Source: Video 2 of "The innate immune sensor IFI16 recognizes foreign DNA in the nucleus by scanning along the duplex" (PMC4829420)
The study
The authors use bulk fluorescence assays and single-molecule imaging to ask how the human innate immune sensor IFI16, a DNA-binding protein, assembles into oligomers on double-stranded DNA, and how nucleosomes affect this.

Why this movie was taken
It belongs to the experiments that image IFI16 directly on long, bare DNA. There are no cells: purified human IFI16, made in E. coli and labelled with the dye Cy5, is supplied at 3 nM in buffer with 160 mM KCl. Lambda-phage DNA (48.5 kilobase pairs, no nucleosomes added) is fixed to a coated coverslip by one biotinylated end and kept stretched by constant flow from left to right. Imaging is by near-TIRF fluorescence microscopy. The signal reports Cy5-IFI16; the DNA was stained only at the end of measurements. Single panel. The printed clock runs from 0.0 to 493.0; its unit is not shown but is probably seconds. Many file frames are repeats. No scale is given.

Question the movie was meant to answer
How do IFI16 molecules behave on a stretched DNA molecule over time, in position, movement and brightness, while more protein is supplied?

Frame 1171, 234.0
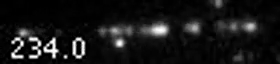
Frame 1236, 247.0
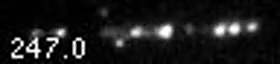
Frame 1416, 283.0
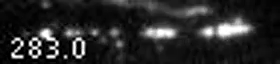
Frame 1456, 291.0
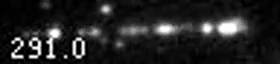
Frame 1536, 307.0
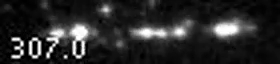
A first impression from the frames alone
Contacts between IFI16 assemblies have two outcomes on the same DNA: lasting fusion or reversible crowding. Seen: two bright bodies near the free end join into one compact body, while an apparently continuous middle tract resolves into separate bodies within a few clock units and divides again. Later middle tracts also join and part (420 to 434, 463 to 473). Known: pyrin contacts join bound IFI16, and completed filaments are reported to be stable. Inference: touching is not enough. A lasting joint may need compatible filament polarity, enough copies, or free pyrin faces, so two assemblies pointing opposite ways could collide without joining.

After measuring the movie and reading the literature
Do touching IFI16 clusters really join, then part?
Two glowing protein clusters on one DNA come too close to tell apart for about 15 clock units, and a neighbouring row that seems joined still shows gaps in every frame, so the movie does not demonstrate two kinds of contact between clusters.

The claim needs three things: contact in both places, lasting union at one, and loss of contact at the other. Contact cannot be tested at this resolution; union is not shown to last; loss of contact is not shown. There is one DNA and one event of each kind.

At the free end, two IFI16 bodies start 14 px apart (about 0.84 um; scale from Fig 2C) at clock 247 and draw together. From 254 to 260 the fits put them 5-8 px apart in 7 of 7 frames. The image is clipped there, and simulation cannot tell 0 from 5 px. So they came within roughly 0.3-0.5 um, and may or may not have touched. At 274-280 two lobes 10-12 px apart are back in 7 of 7 frames. A brightness step at 274 favours a new arrival; the restored spacing and near-equal lobes favour parting. I leave this open.

The middle tract that looked joined at 277-283 has at least two brightness maxima in 7 of 7 frames. One uniform continuous filament fits worse than three bodies in 7 of 7 frames. But a control went against my first reading: three bodies forced on a simulated continuous tract also come out 10 px apart, and a short filament plus one body fits as well as three bodies (better in 3 of 7). So the tract was not one even, unbroken body, but two of its members could have been touching. What is seen to move is the upstream body, about 8 px in and back. The later tracts are too clipped to judge.

No contact rule is required. In a model of non-sticking walkers at the diffusion of about 8-mers, staying close for 15 s and parting within 7 s are both common; at single-molecule diffusion the long stay would be rare. This is a scale argument. DNA fluctuation was not separated, and the cause is untested.

The source paper plots this DNA in Fig 2C, says molecules join clusters stochastically and that clusters become stable, but scores no contact lifetimes; its code ends at first meeting. Fig 4B shows bare-DNA tracks reaching a bright free tip. Later work holds that assembled IFI16 filaments do not dissociate, and AIM2 oligomers are below optical resolution. In my searches I found no study of colliding IFI16 assemblies.

The other two movies could not test the claim. The approach and the changes in contrast are real; the contrast between lasting fusion and reversible crowding is best read as resolution and clipping. Polarity remains a guess. Raw unclipped two-colour data would decide it.

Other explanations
1. Free-end pair adhered and a third body arrived at 269-274 (about 45% for this event). For: fitted amplitude sum steps up by about 90-100 at 274, main lobe stays bright. Against: sum depends on sigma; the bodies at ~187 and ~207 remain in place, so the arrival would be from solution or unresolved.
2. Free-end pair came close and re-separated (about 40%). For: 10-12 px spacing and near-equal amplitudes at 276-280 resemble 247; sum at 269-273 does not exceed 247. Against: step at 274.
3. Middle: real partial contact between two neighbours, then loss (about 12%). For: filament plus body fits 3 of 7 frames better. Against: only the outer body is seen to move, and no test shows contact.
4. Polarity or valency decides the outcome (about 3%). No readout; one event on each side.
5. Liquid-like fusion (about 3%). Known for IFI16-DNA droplets in bulk; not testable here.
6. DNA bending or fluctuation changes apparent spacing (contributes, not separated).

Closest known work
Nearest: PMC4829420 (source, opened): same DNA plotted, joining and immobile clusters reported; the two-outcome contrast is not. What would be left as new is only that contrast, and it is not supported here.
PMC10693601 (opened, passages): AIM2 on lambda DNA grows next to or onto bound oligomers, which lie below optical resolution; AIM2 does not slide.
PMC10085679 (opened, passages): assembled AIM2 and IFI16 filaments do not dissociate; meeting filaments not addressed in the passages read.
PMC10359621 (opened, passages): IFI16-DNA droplets fuse within seconds; bulk droplets, not bodies on a stretched DNA.
PMC12705702 (opened, passages): IFI16 PYD filament structure; no collision test in those passages.
PMC4742970: abstract only.

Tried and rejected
My earlier statement that the middle is decisively three bodies that never touch is withdrawn: a control on simulated continuous tracts gave the same 10 px gaps, and filament plus body ties with three bodies. What survives is that one uniform continuous tract is disfavoured in 7 of 7 frames. Single-Gaussian fusion test: ambiguous under clipping. Maxima inside saturated plateaus: unreliable, so row sums and clipping-aware fits were added. Amplitude sums to choose re-separation or arrival: sigma-dependent, left open. Filaments of uneven brightness were not modelled. Later tracts: too clipped. First stuck-spot fit converged badly, redone.

